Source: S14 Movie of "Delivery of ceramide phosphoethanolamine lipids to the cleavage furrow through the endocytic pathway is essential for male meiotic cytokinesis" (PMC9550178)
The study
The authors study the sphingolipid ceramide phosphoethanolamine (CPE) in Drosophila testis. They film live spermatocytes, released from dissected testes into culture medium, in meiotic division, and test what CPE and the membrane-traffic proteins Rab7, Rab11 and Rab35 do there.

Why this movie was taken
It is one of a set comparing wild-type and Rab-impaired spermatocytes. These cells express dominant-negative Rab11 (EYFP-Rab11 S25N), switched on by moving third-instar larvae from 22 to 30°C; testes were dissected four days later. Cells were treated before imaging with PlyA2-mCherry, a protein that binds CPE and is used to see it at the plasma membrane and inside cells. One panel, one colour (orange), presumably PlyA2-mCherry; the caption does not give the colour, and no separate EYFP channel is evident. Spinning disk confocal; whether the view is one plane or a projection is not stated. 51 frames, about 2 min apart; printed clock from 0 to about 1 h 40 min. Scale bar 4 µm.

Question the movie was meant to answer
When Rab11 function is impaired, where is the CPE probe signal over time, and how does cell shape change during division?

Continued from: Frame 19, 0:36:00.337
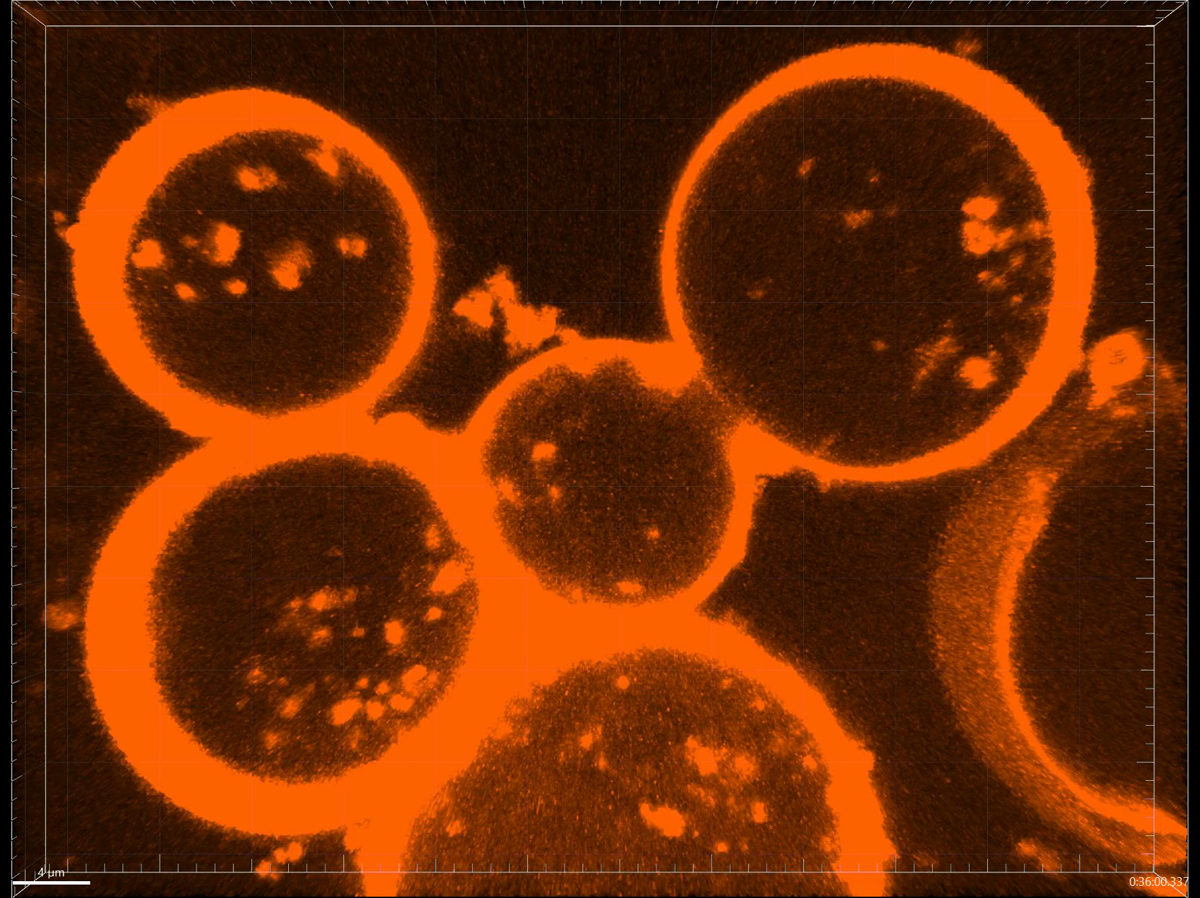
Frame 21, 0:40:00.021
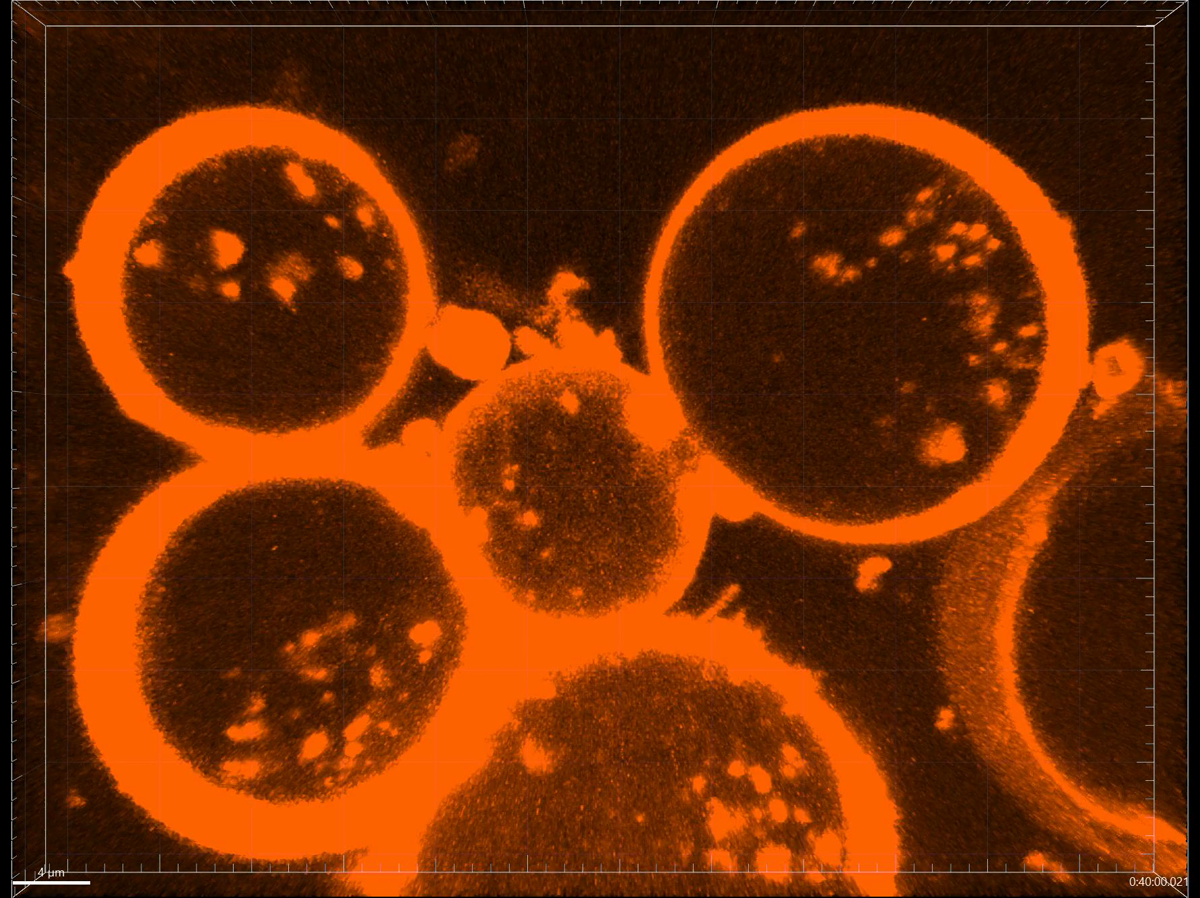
The right spermatocyte's furrow is creeping inward again: its apparent opening narrows from about 3.5 µm to under 3 µm at 38 min and roughly 2 µm now, with PlyA2-mCherry haze across the gap. The ring can probably still work despite impaired Rab11, but far more slowly than in early ingression, perhaps because new membrane is scarce. Closure is not shown, since haze from membrane above or below focus could hide a bridge. The free lobe keeps its 20 µm width, so gross cytoplasmic flow remains stopped.

The probe-rich thickening beside the bridge persists and becomes a rounder knob at the confined lobe's edge, favouring folded or accumulated membrane over a brief glimpse, though an overlapping outer bleb remains possible. Nearby, a smooth, probe-rich body about 4 µm wide appears outside the confined lobe, perhaps a shed bleb or drifting membrane.

The left daughters stay separated by their continuous boundary. Puncta keep reshuffling, mostly away from both division sites. The lower cell remains undivided.

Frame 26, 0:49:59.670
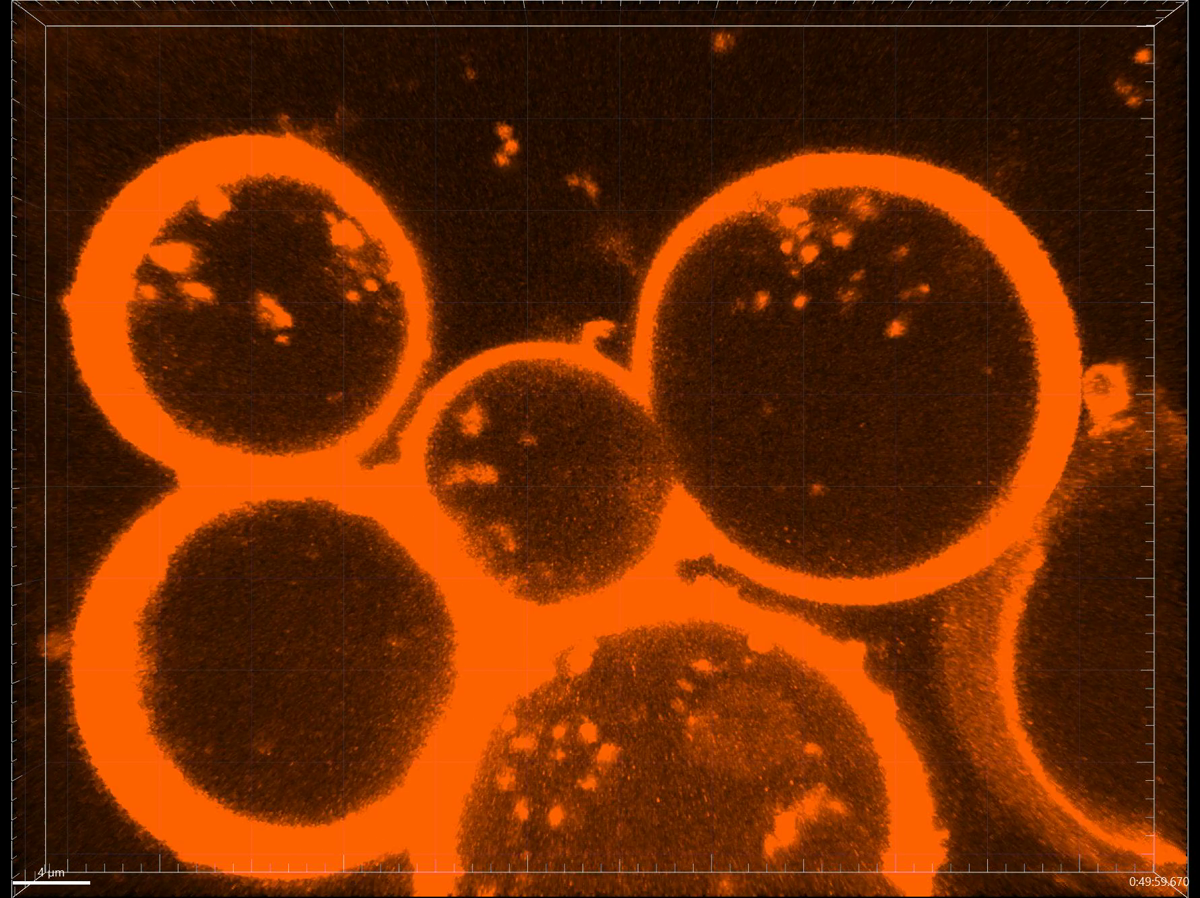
The right spermatocyte's furrow comes close to sealing, then gives way. Its apparent gap falls from roughly 2 µm at 40 min to about 1 µm or less at 44 min, filled with PlyA2-mCherry haze. From 46 min the gap widens while the haze still spans it, reaching about 4 µm by 50 min, when the haze thins and the cytoplasm of the two lobes again looks continuous. The furrow is probably relaxing, as expected if the ring cannot hold tension or stabilise its membrane with Rab11 impaired. However, the confined lobe's rim becomes thinner and sharper from about 46 min, so the section may also be passing closer to the bridge's middle, and part of both the narrowing and the reopening could be a focus effect. Lobe widths stay near 20 and 12 µm, so there is no sign of the lobes merging.

The probe-rich knob shrinks toward the bridge and disappears by 46 min, arguing against stable membrane accumulation there.

The left daughters keep their boundary. The lower daughter's puncta vanish, return and vanish again, so they are probably moving through focus rather than being lost. The lower cell remains undivided.

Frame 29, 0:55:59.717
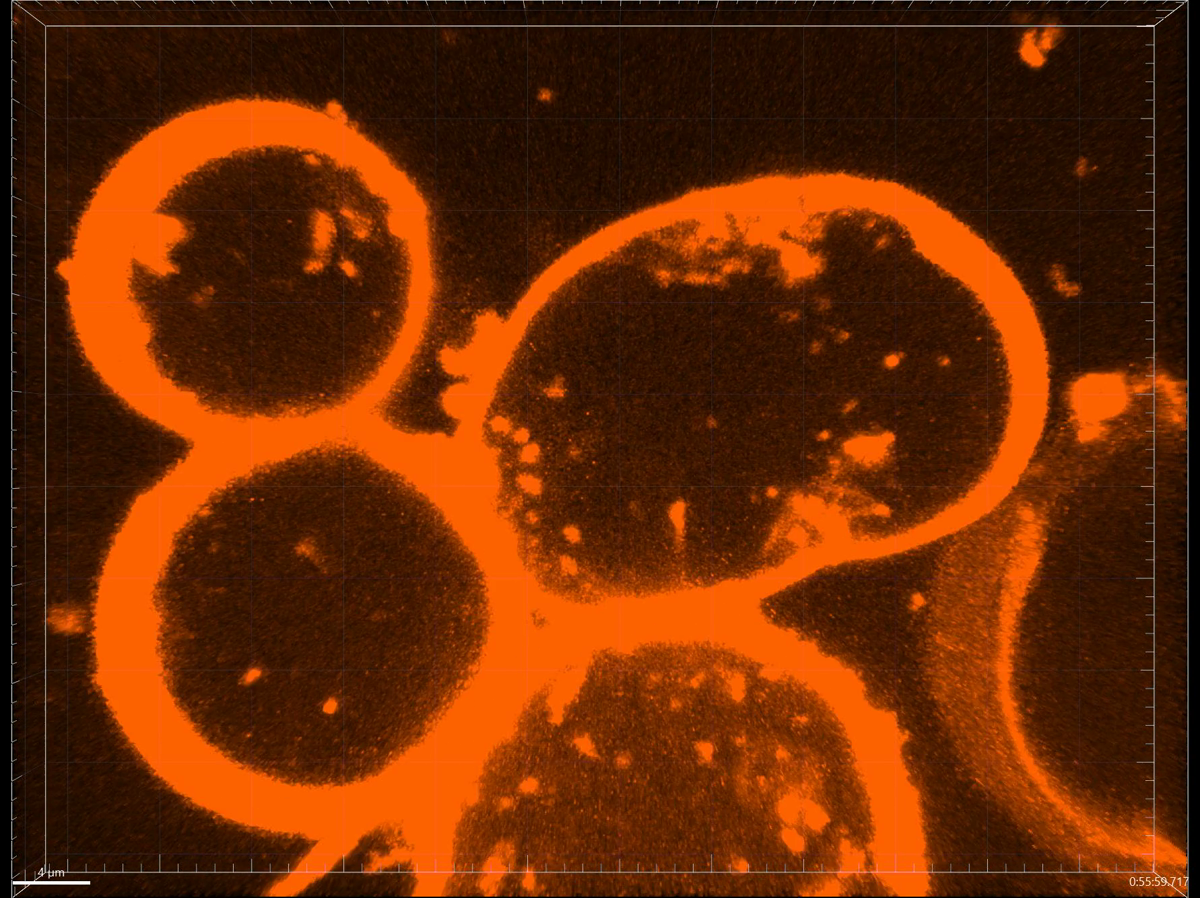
Cytokinesis fails in the right spermatocyte: its furrow regresses and the two lobes rejoin as one oval cell about 27 by 20 µm inside the rim. The bridge is still about 4 µm wide at 52 min and widens to about 5.5 µm at 54 min, while the cell shortens from about 32 to 31 µm, so it was already yielding before the end. By 56 min the waist is gone: the last of a furrow built over more than 20 min collapses within about two. That speed suggests the ring lost its hold on the membrane, letting surface tension and the smaller lobe's higher pressure reopen the bridge. This fits Rab11 being needed to stabilise the furrow, though this movie alone cannot prove the cause.

A bulb-tipped PlyA2-mCherry tether standing on the confined lobe's outer surface at 52 to 54 min is gone by 56 min. Probe-rich clumps now line the merged cell's flanks, perhaps surplus furrow membrane or regrouped endosomes, while puncta remain at the former confined pole.

The left daughters keep their boundary, so the neighbours' outcomes differ so far.

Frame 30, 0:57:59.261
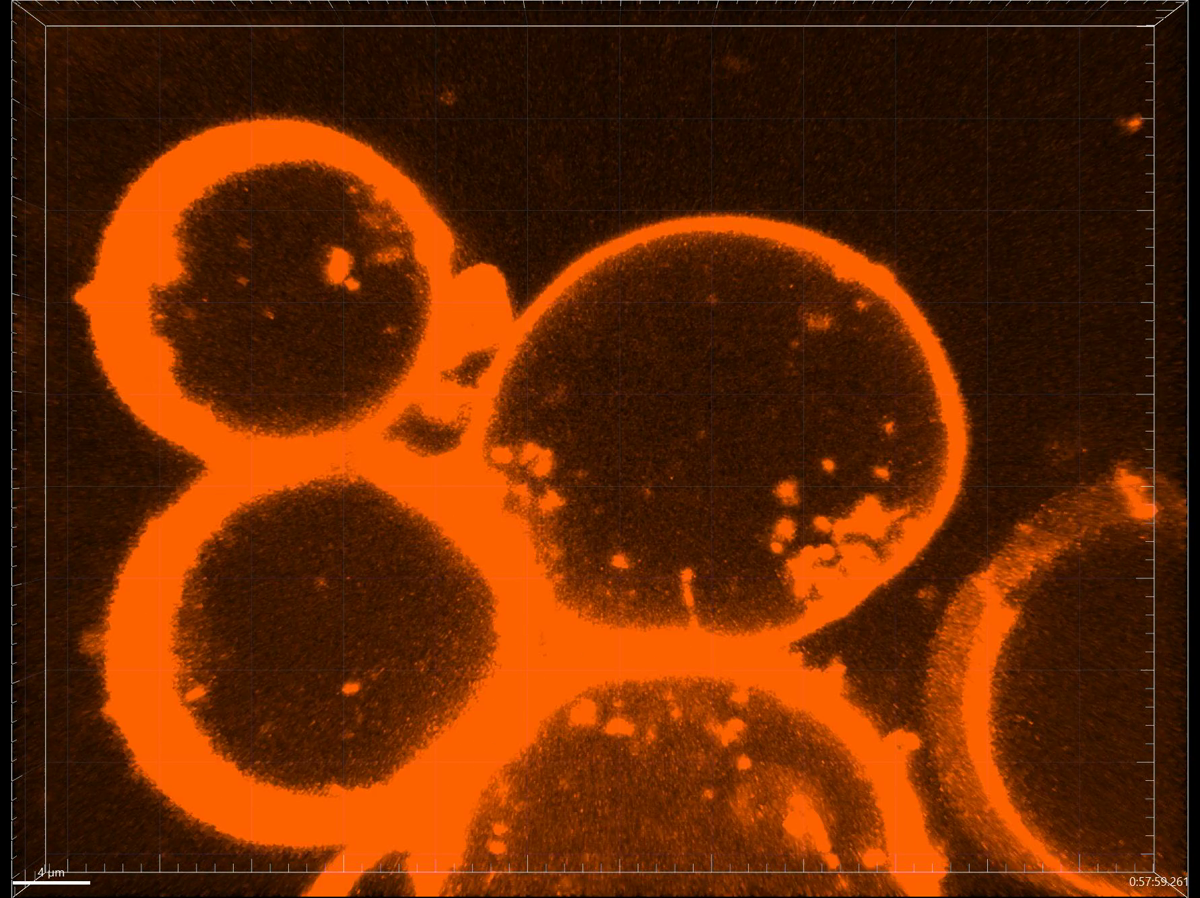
The failed spermatocyte is now rounding up, relaxing from an oval about 27 by 20 µm inside the rim to roughly 23.5 by 20.5 µm, with no waist left. Once the ring lets go, cortical tension should pull the rejoined lobes toward a sphere. This supports real furrow regression over a glimpse through an open bridge, although some of the shortening could be tilt. The cell is probably binucleate, but no DNA marker shows this.

The PlyA2-mCherry clumps along the upper flank have left the section, while those on the opposite flank form a tighter group of rounded bodies. Surplus furrow membrane may be being internalised, or endosomes regrouping, but rotation or a focus shift could also explain it; the thinner rim suggests a changed section. At both 56 and 58 min a thin, bulb-tipped stalk about 3 µm long points into the cytoplasm from the membrane facing the lower cell. It may be a membrane tubule being drawn inward, or a process of the lower cell pushing in; it lies on the opposite side from the earlier outward tether.

The left daughters keep their boundary.

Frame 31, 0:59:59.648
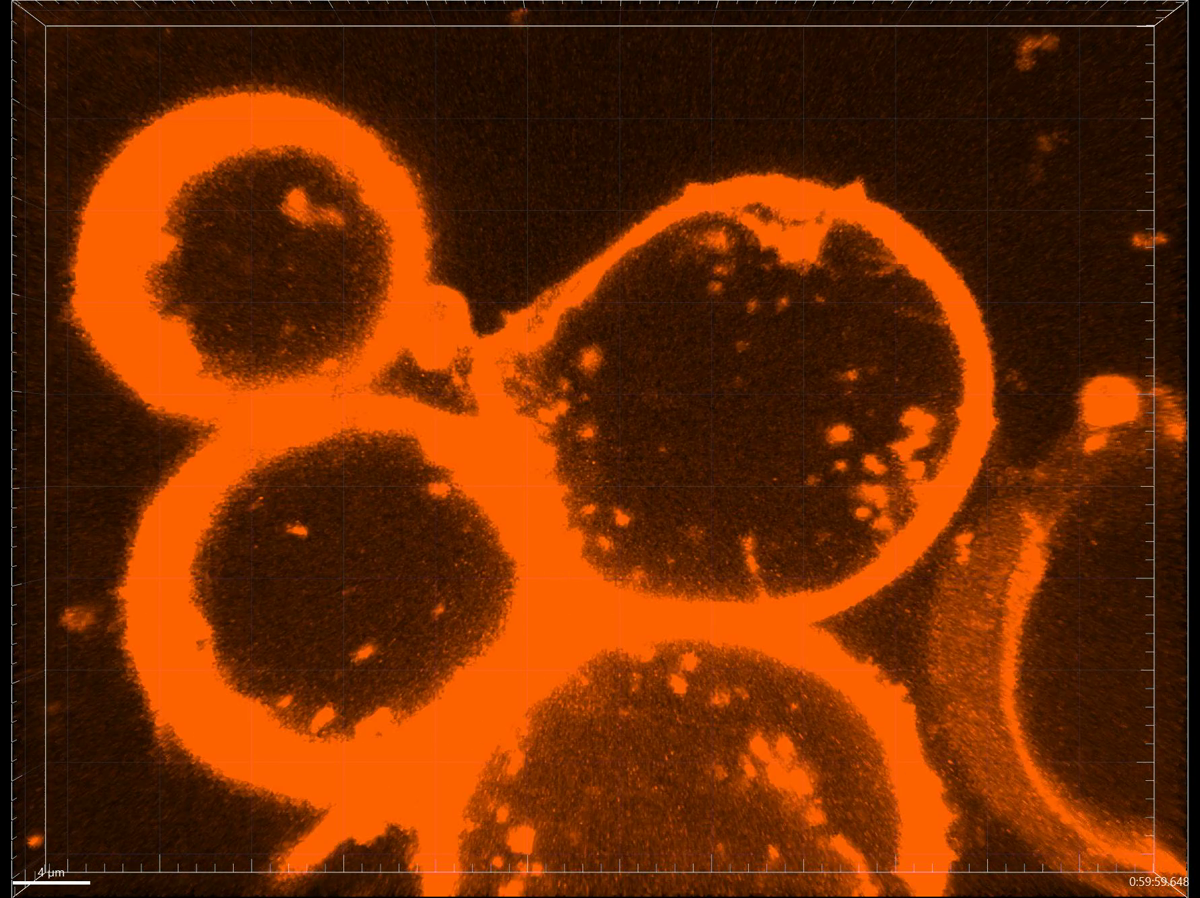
The failed spermatocyte keeps rounding up as one cell: inside the rim it goes from about 23.5 by 20.5 µm to roughly 21 by 20 µm, and no cleft returns. Cortical tension is probably still erasing the asymmetry left by the collapsed furrow. The rounding is not free, though. Its side facing the left pair is drawn into a taper, probably because adhering membrane tethers it as the cells shift.

On its upper flank, PlyA2-mCherry marks an inward fold or clump with small dark gaps. This may be surplus furrow membrane buckling or being internalised, but clumps were there at 56 min and probably just returned to the section. The opposite group of rounded bodies spreads out along the flank. The inward-pointing stalk persists for a third frame, so it is more than a momentary contact.

The left daughters stay separated. The upper one's interior looks smaller within a thicker rim, while puncta reappear in the lower one; both suggest tilt or focus. The lower cell remains undivided.

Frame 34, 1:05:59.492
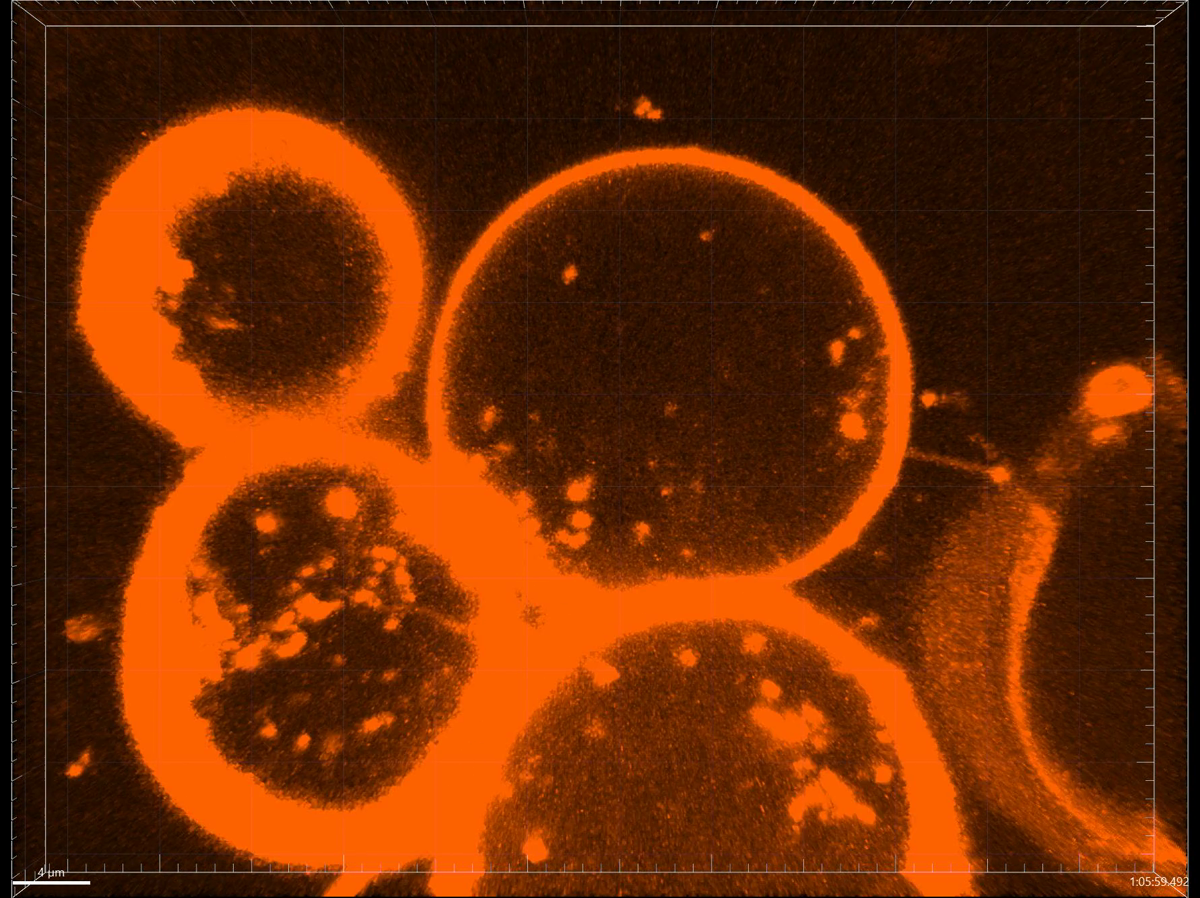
The failed spermatocyte has settled into a single, nearly round cell, so the furrow's collapse looks lasting over these ten minutes. By 62 min its taper toward the left pair has released, letting cortical tension smooth the surface. The cell now measures roughly 23 by 21 µm inside a thin, sharp rim. That is larger than at 60 min, probably because the section passes nearer its widest level, so some of the shrinkage seen then was likely focus or tilt.

The inward fold and stalk are both absent by 62 min, so neither is clearly a persistent store of surplus membrane. From 64 min a thin PlyA2-mCherry-positive thread links the cell to a bead beside its neighbour. The thread lengthens from about 3 to 5 µm as the cell shifts away, as expected for a membrane tether pulled out at an adhesion.

The left daughters stay separated. In the lower one, puncta that sat near its far pole at 62 min fill the cell at 64 min and by 66 min form a band across it, with their average position now slightly on the side facing its sister. Endosomes may be moving belatedly toward the old division plane, but rolling of the cell, which would bring another part into view, is equally plausible.

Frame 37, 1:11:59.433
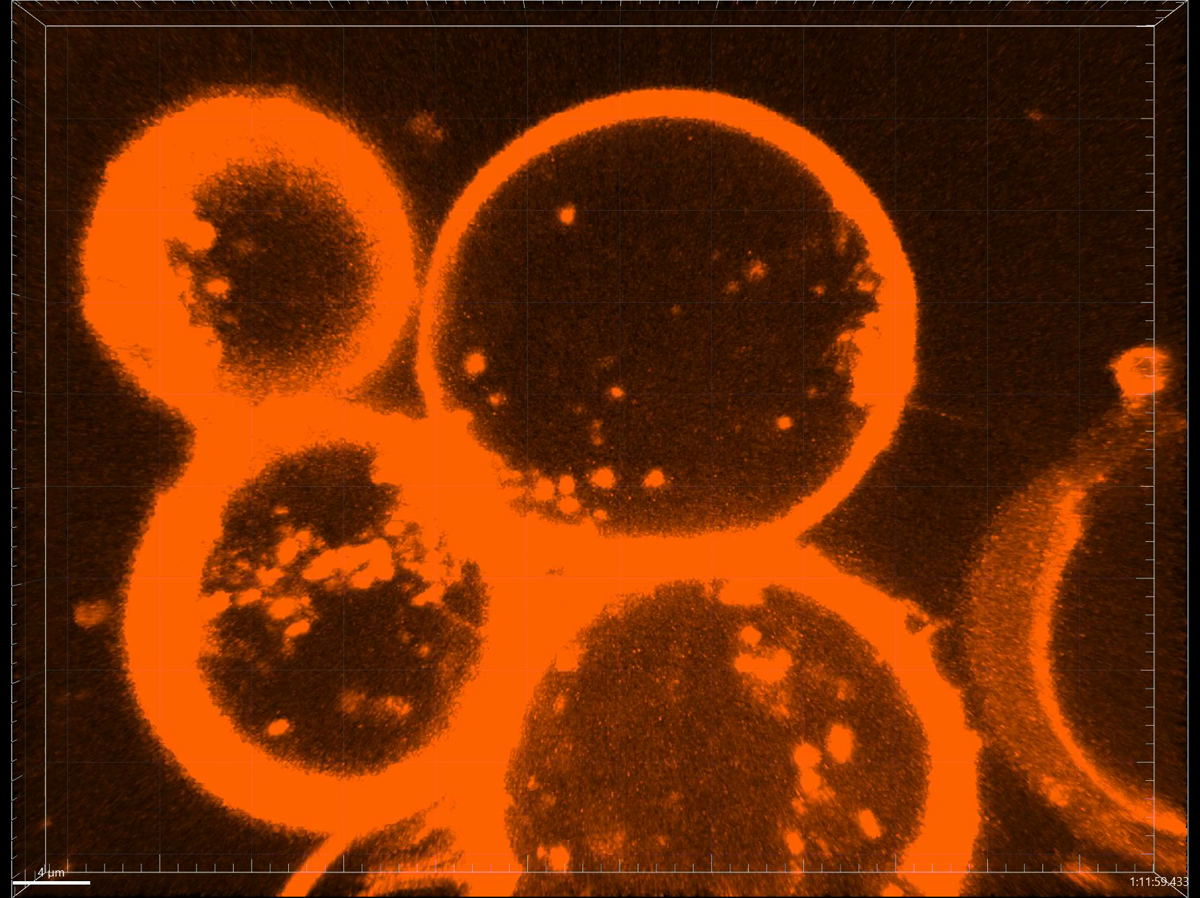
The failed spermatocyte stays a single rounded cell, about 23 by 21.5 µm inside its rim, with no sign of a new furrow. Its regression therefore now looks stable for more than 15 minutes, and cortical tension probably has little shape left to correct.

The main change is at the flank facing away from the left pair. PlyA2-mCherry puncta that lay just inside the membrane at 66 min join the rim by 68 min, then spread into a ragged patch about 5 µm long. Endosomes may be gathering or docking there, perhaps slowed in recycling by impaired Rab11, but membrane folding could look the same. The whole rim thickens too, so a changed section may exaggerate the patch. The membrane thread dims to a faint trace as the neighbour shifts away, probably stretching thinner or leaving focus.

In the lower left daughter, puncta spread at 68 min, then pack into a dense band by 70 to 72 min, in the half facing its sister and some 2 to 3 µm from the cell's centre. Its recurrence favours real endosome clustering around puncta-free territories, possibly nucleus or spindle, over focus alone. The band nears but does not touch the division boundary, so late recruitment there is possible, not shown. Both left daughters and the lower cell remain undivided.

